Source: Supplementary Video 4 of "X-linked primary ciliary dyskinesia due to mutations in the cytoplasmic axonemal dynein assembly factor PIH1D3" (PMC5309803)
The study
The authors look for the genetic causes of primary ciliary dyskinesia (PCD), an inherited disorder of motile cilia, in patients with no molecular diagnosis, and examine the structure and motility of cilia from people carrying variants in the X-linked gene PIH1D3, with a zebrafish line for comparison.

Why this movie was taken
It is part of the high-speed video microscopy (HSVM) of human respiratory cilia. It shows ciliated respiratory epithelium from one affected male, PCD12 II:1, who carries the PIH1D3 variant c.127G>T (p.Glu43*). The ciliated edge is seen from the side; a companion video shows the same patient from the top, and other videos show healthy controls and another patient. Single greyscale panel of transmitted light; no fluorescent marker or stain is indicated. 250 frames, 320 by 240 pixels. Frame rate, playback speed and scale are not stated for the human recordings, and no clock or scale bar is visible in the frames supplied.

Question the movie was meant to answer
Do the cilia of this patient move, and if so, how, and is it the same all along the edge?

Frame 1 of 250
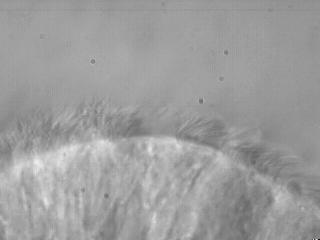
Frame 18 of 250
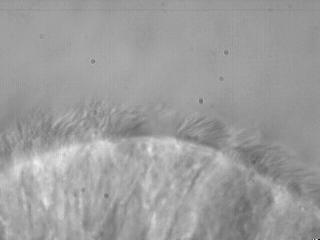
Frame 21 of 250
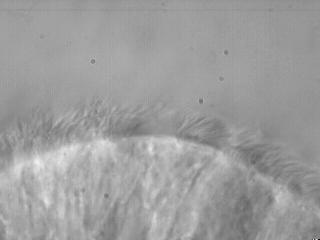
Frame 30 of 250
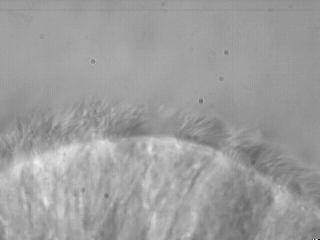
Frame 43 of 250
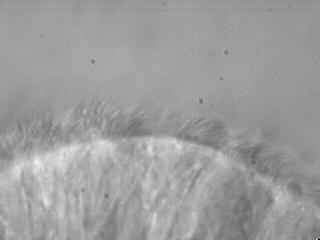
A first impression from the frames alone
Neighbouring patches run as separate clocks that slip in phase and never lock. Gap-side leans recur at frames 18, 60, 101, 144, 184 and 226 (about 42 per cycle). Upright postures beyond the crest recur at 9, 48, 87, 124, 165, 205 and 242 (about 39). The delay between the two grows from 9 to about 21 frames (9, 12, 14, 20, 19, 21), a steady slip. The splayed flank takes about 48 frames and the faint cilia about 72. Each rhythm is regular, so beating is well timed within a patch, but neighbours are not entrained. Established knowledge: healthy airway cilia tend to synchronise hydrodynamically into metachronal waves. Inference: the beat generator survives, but the stroke is too small to couple cells.

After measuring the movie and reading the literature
Patient's cilia beat as a mosaic of rhythms
In two films of one patient with defective cilia, neighbouring patches of airway lining beat steadily but at clearly different speeds, up to about twofold apart, whereas two healthy control films show one speed or only mild differences.

The cause of what follows is untested: nothing here links beat frequency to dynein content, and it is one patient.

The cilia of PCD12 move, and not in the same way along the edge. Reading left to right, a cycle takes about 58 frames on the far left, 48 on the splayed flank, 69 in the next tuft, 42 at the gap side, 73-78 over the sparse stretch and crest, then a mixture of about 40 and 59 beyond it. Where the 42-frame tuft touches the 73-frame cilia they slip by 2.6 cycles in one recording. Drift is negligible, no frames repeat, and the main vibration lies at other frequencies.

The first reader's four periods are right. The pair chosen to prove slip is the weakest: far apart, 5% different, and its 0.3-cycle slip is within what the healthy edge shows. 'Never lock' is too strong for a few cycles, some neighbours are locked, and one region holds two clocks.

The controls support a larger spread in the patient. From the side, 10 of 38 neighbour steps exceed 10% in the patient and 0 of 38 in the control, whatever the window or strip width tried. From the top it is 54 of 145 against 10-14 of 135-146. So both patient films exceed both control films, but the healthy top view is mildly patchy, and by another measure the top views are closer, 47% against 33% of pixel pairs. The other PIH1D3 patient filmed, PCD392, is static, so the claim stops at PCD12.

The likeliest explanation is that groups of cilia differ in intrinsic frequency because they carry different amounts of dynein. Patient staining is patchy and tomograms vary in inner arms; against it, all tomograms keep outer arms, which are thought to set frequency. 'Stroke too small to couple' is not needed: a 1.76-fold mismatch exceeds the roughly 10% over which close Volvox flagella can lock, and the slipping tufts are among the more mobile. Most patches do move less than control, so weak coupling may contribute. Overlapping cells or sampling damage remain possible.

The paper reports static patches beside patches of normal frequency but disorganised beating; in what I read it gives no patch frequencies. Patchy frequency is known in airway cultures, with a warning that it explains coordination poorly. What is left as new is the size and sharpness of the steps in this patient's tissue: a new case of a known kind, testable by mapping frequency and then staining dynein in the same cells, in more donors.

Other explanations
1. Weak coupling through small or irregular strokes with near-normal intrinsic frequency. For: motion index mostly below control. Against: it does not by itself make frequencies differ nearly twofold. About 0.1 as main cause; may contribute.
2. Ordinary healthy patchwork, or brushing, inflammation or temperature damage. For: control top view has 7-10% of neighbour steps >10% and 33% of pixel pairs; healthy cultures show patchy frequency maps; only one patient. Against: both patient films exceed both controls. About 0.3; damage in this sample cannot be excluded.
3. Cells overlapping in depth. For: two periods beyond the crest. It can put two rhythms in one place, but does not create different rhythms; compatible with the best explanation.
4. Passive dragging. Slow patches have periods absent from their fast neighbours, so are not dragged by these; but the low-motion bump (0.36 v tissue 0.16) near 73 frames may be dragged by the gap, or static. An unseen mover out of focus is not excluded.
5. Vibration, compression or filter artefact: under 0.02 (background amplitude 27-37 v 502-622 through the same filter; unfiltered rhythms).

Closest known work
Nearest opened: PMC13672628 (passages): healthy and PCD nasal cultures; frequency maps are patchy, quantified by a frequency correlation length that is only weakly related to coordination length. Same: frequency patchwork. Differs: cultures, reflection imaging, no PIH1D3/DNAAF6 data in the passages read, no slip between named patches. 
PMC5309803 (source, opened): same patient and film; patchy and disorganised, without frequencies per patch.
PMC3934921 (opened): PCD samples mixing static and uncoordinated cilia; one subject with loss of both arms had 8.3 Hz mean with mixed static and abnormal cilia; no maps.
PMC6467870 (opened): cultured airway cells do not beat uniformly; cystic fibrosis and healthy.
PMC4113993 (opened): linear phase drift when mismatch exceeds coupling; Volvox. PMC3973360 (abstract only): Chlamydomonas.
PMC3607980 (opened): software giving frequency per region. PMC5364668 (opened): nothing relevant in the passages.
Left as new: the size and sharpness of the frequency steps, and the slip, in fresh PIH1D3-mutant tissue of one patient. Relevant papers outside the open collection could not be checked.

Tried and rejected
The cited gap-side/beyond-crest slip as key evidence: reproducible, but within control variation and not between neighbours. Phase from one complex spatial pattern failed for the flank and far left (residuals 0.23-0.26 cycle), and gave the headline pair only 0.19 cycle of slip; replaced by filtered first components, while spectra along the edge give the same map. Cycle regularity is not diagnostic alone: tissue below, through the fast filter, gives equally low variation (median 0.036). The first component of the splay ROI also drifts in shape early in the film, so 'regular' is a statement about its filtered rhythm. Splitting the film: the gap-side, gap-edge and far-left periods hold, but the crest drifts from 72.5 to 63 frames in overlapping windows, with only about two cycles each. Ten searches found no per-patch frequency map for PIH1D3/DNAAF6.

